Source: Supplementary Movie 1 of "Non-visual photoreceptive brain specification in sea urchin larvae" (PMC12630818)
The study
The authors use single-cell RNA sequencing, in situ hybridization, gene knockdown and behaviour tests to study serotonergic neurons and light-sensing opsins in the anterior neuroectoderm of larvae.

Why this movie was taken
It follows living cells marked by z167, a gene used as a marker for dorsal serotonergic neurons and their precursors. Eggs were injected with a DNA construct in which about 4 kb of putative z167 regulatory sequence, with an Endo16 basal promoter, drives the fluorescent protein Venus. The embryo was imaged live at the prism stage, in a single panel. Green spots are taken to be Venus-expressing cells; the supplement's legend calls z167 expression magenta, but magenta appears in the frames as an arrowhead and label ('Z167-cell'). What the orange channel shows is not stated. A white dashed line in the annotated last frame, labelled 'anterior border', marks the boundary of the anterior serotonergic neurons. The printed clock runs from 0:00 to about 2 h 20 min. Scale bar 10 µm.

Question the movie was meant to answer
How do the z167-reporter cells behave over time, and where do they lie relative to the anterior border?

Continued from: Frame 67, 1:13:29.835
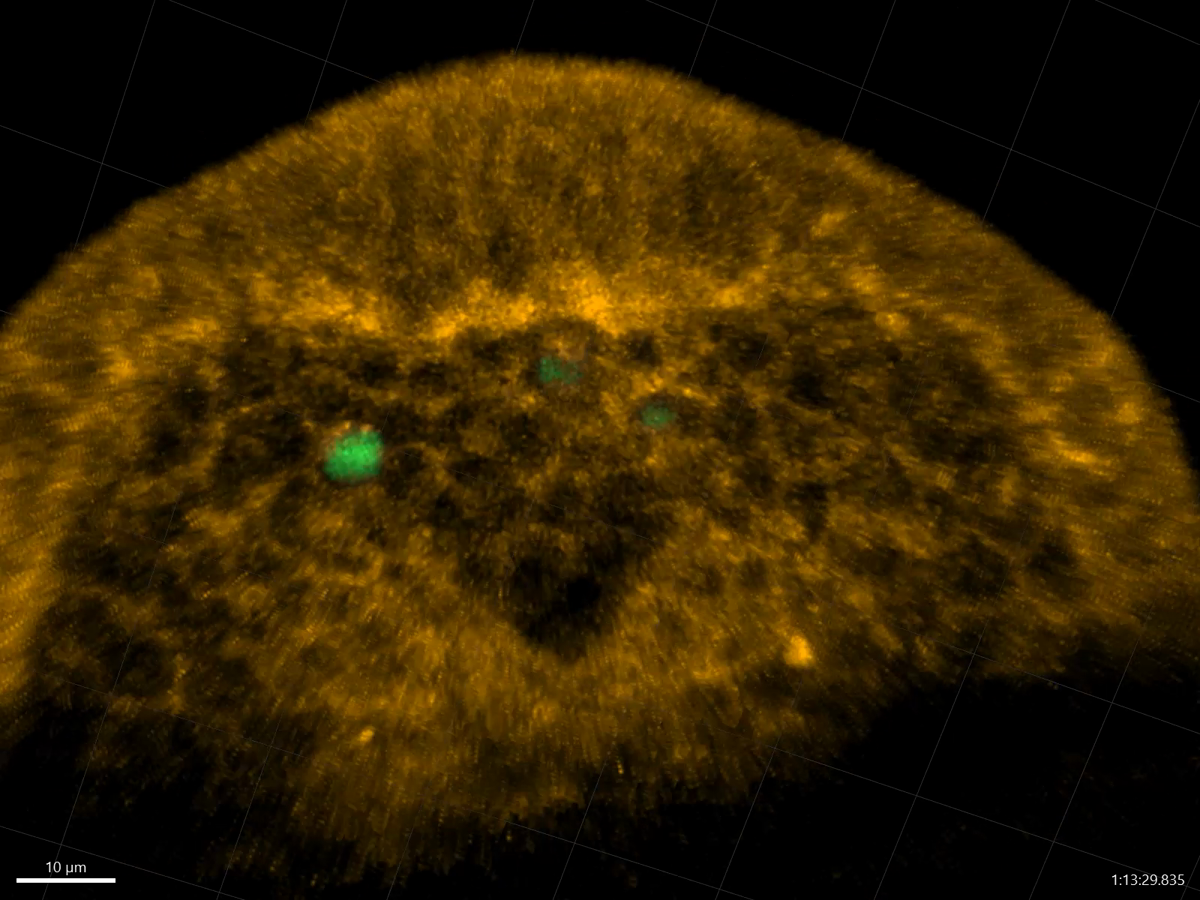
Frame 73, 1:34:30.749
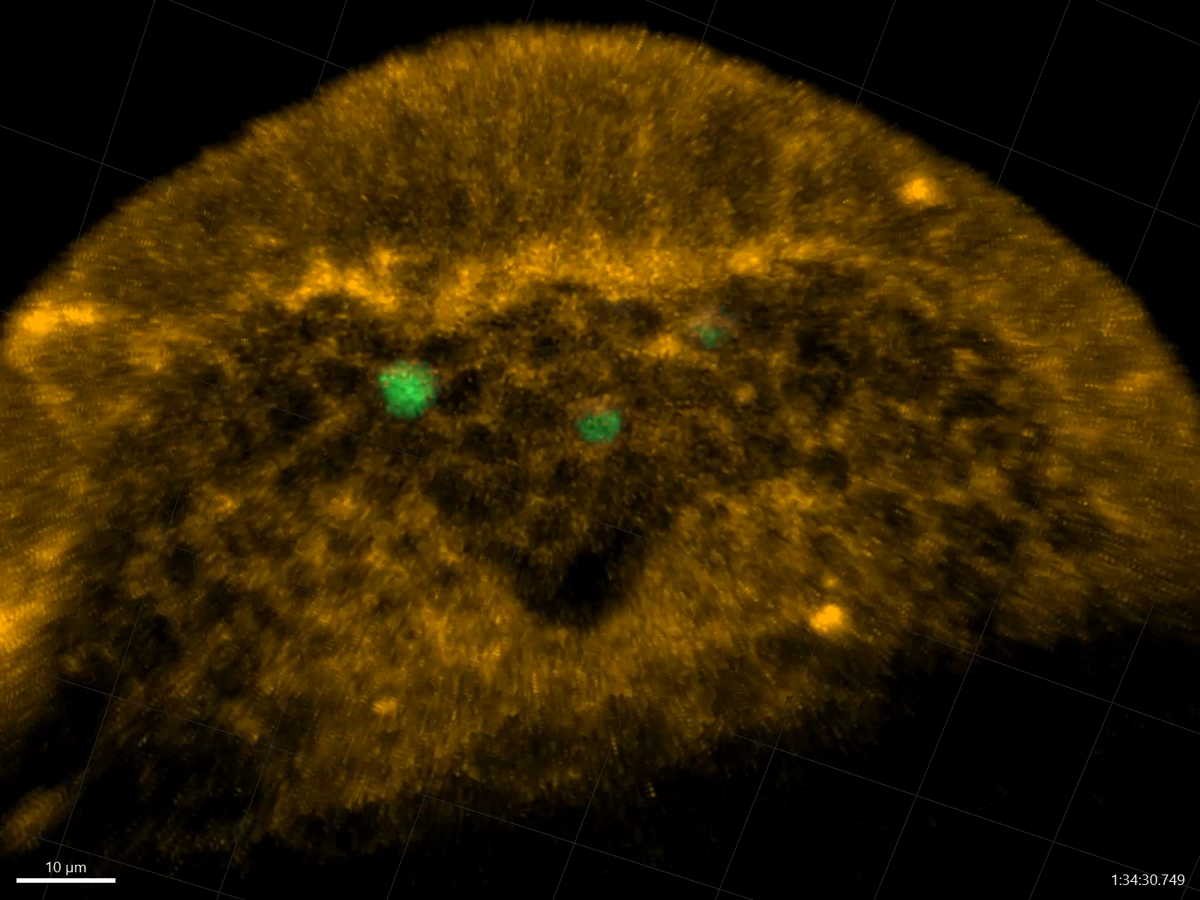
The marked z167-reporter cell reverses again and heads back toward the anterior neurons, so its withdrawal was another swing rather than a departure. After a few minutes near its starting place, its gap to the border falls from about 13 to 8–9 µm. It also recovers roughly 4 µm sideways toward the hollow, beyond the embryo's drift. The cells around it do not share this movement, so the back-and-forth suits a motile cell body testing contacts among its neighbours. It stays round, with no clear process or division.

The two fainter Venus cells swap positions relative to the border. The one near it dims, then reappears about 13 µm behind it and brightens; the other nearly vanishes, then returns farther to the side, about 5–6 µm from the border. Fading and return within minutes favour changing depth over changing z167 activity. Because both became nearly invisible as they moved, their identities are uncertain across the gap, and my labels "weaker" and "third" may no longer follow the same cells.

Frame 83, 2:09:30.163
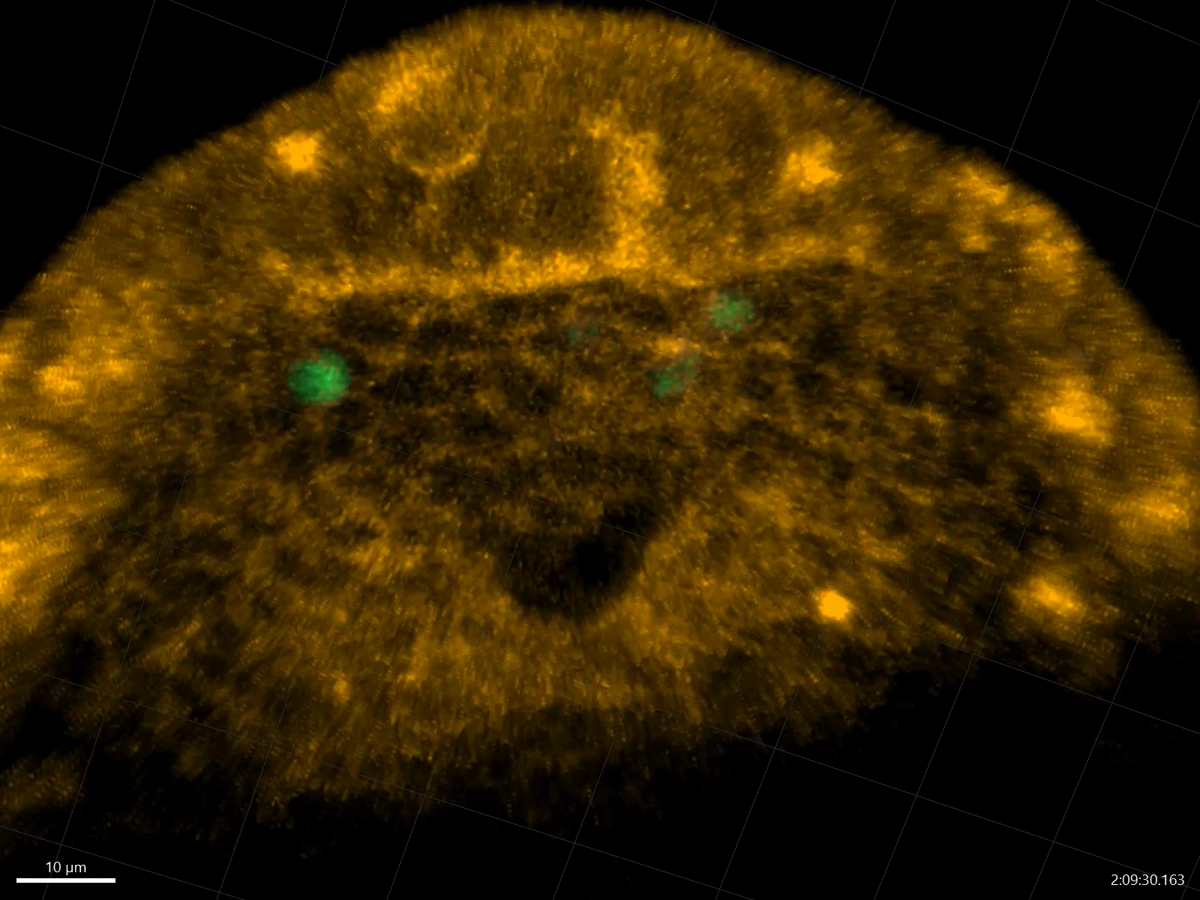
The marked z167-reporter cell again approaches the anterior neurons without joining them, then slides along behind the border. Its gap narrows from about 9 to 6–7 µm by 1:52. It then slides about 8 µm outward relative to its neighbours over the next 17 minutes, some 3 µm of that just after 1:59, and ends again near 9 µm. The border and cells around it move only about 3 µm the same way, so the cell probably changed neighbours. Its Venus dips around 1:59–2:02 and then largely recovers, as if it briefly went deeper.

Two fainter Venus cells come within 5–6 µm of each other around 1:48–1:59, then part to about 9–10 µm, the nearer ending only 3–4 µm from the border. A fourth, barely detectable signal appears between them and the marked cell; a cell coming into view is likelier than a daughter, since no division is visible.

The anterior epithelium also changes. From about 1:41, one counterstained cell brightens near its outer surface, then down to the border band; a rounded outline forms nearby, and several further compact bright patches appear along the outer epithelium by 2:09. Columnar cells changing shape, taking up stain, being damaged or rotating into view could explain this.

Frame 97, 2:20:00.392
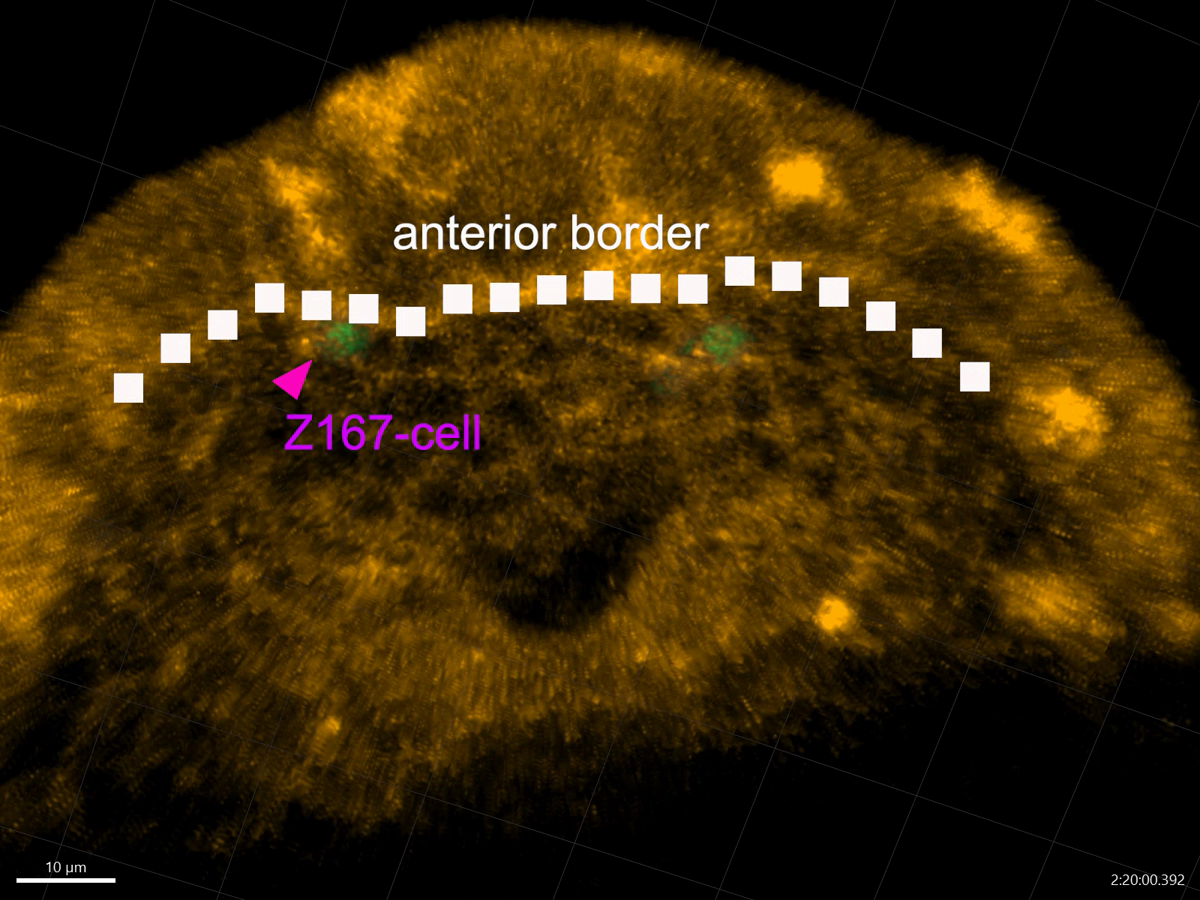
The cell the authors mark as the z167-reporter cell ends just behind the anterior serotonergic neurons without visibly crossing the border, but the last step is too abrupt to follow with confidence. For seven minutes the bright cell mostly slips outward, another 4 µm relative to its neighbours, and its gap narrows only from about 9 to 8 µm. In the final 3.5 minutes the marked signal is about 8 µm nearer the midline and 4 µm farther forward, stopping about 3 µm from the border. That is some 9 µm, or 2.5 µm per minute, the fastest step in the movie, while the border and hollow barely move. The Venus there is smaller and only about a quarter as strong, and the bright cell's previous place is empty. The cell may have moved forward and deeper, or it may have left view while a different faint cell appeared; only the authors' label joins the two.

The nearer faint Venus cell falls back slightly to about 6 µm, and its companion nearly vanishes, probably going deeper. Over the movie, then, the marked cell moves back and forth, from about 14 µm to about 8 µm before this step and 3 µm if the last signal is the same cell. In other work on this species, serotonergic neurons differentiate at the dorsal and lateral edge of the anterior neuroectoderm (PMC4839626), so an ending beside that edge would fit precursors joining it, but integration, axon growth and final fate remain unseen.

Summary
The anterior neuroectoderm produces the larva's serotonergic neurons. In this movie, z167 regulatory DNA labels a few presumed dorsal serotonergic cells or precursors behind the anterior group. The brightest, marked cell starts about 14 µm from the anterior border and approaches in two quick steps: to about 10 µm by 0:07, where it rests until 0:28, then to about 6 µm by 0:35. It shuffles there until about 1:06, withdraws to 13–14 µm by 1:13, returns to 8–9 µm by 1:34 and 6–7 µm by 1:52, then slides outward along the border. At 2:16 it is about 8 µm away; the signal labelled as this cell at 2:20 is about 3 µm away. The cells beside it, the border and the hollow move together throughout, so its steps of several micrometres are movement relative to its neighbours, not embryo drift, and a tilt is unlikely. Such reversals suit a motile cell body that makes and breaks contacts, although no contacts were resolved. Fainter Venus cells also shift and fade within minutes, probably by changing depth, and one ends about 6 µm from the border. No cell visibly divides, sends out an axon or crosses the border.

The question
The movie answers the question partly. The z167-reporter cells lie behind the anterior border throughout. The marked cell moves back and forth, with a secure net approach from about 14 to 8 µm by 2:16. A final approach to 3 µm depends on the last step, when the signal jumps about 9 µm and loses three quarters of its strength between two recordings; a different cell could have come into view. The cell had already been 5–6 µm away an hour earlier and left, so being near the border does not mean it has joined. This fits precursors moving toward the anterior neurons, but does not show a lasting one-way migration, integration or serotonergic fate. Depth is unmeasured, and the fainter cells cannot be followed reliably. The dashed line is the authors' annotation, with no serotonin marker to confirm it here.

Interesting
First, the marked cell reverses and pauses instead of advancing steadily. It may be sampling neighbours or following a weak or changing cue. Confidence that it moves relative to the tissue around it is good; confidence in the reason is low. Three-dimensional tracking against nuclear-labelled neighbours would test this, followed by inhibition of actomyosin.

Second, the marked cell stays rounded, with no process visible. It may move by squeezing its body, or Venus may miss thin protrusions or be concentrated in one part of the cell. Another migrating sea urchin cell, the pigmented immunocyte, is also spherical while it travels but carries many short projections (PMC4996649), so a round signal does not exclude them. Confidence in the rounded signal is high, but in the mechanism low. A membrane-targeted reporter under z167 control would help.

Third, several compact, strongly counterstained patches appear in or near the outer epithelium from about 1:41 and are still there at 2:20; they are mostly absent earlier. They could be cells changing shape, taking up stain, arriving from inside (pigment cells, for example), rotating into view, or suffering imaging damage. Confidence in the change is good, in any cause low. Pigment-cell and cell-death markers, with less-illuminated controls, would separate these.

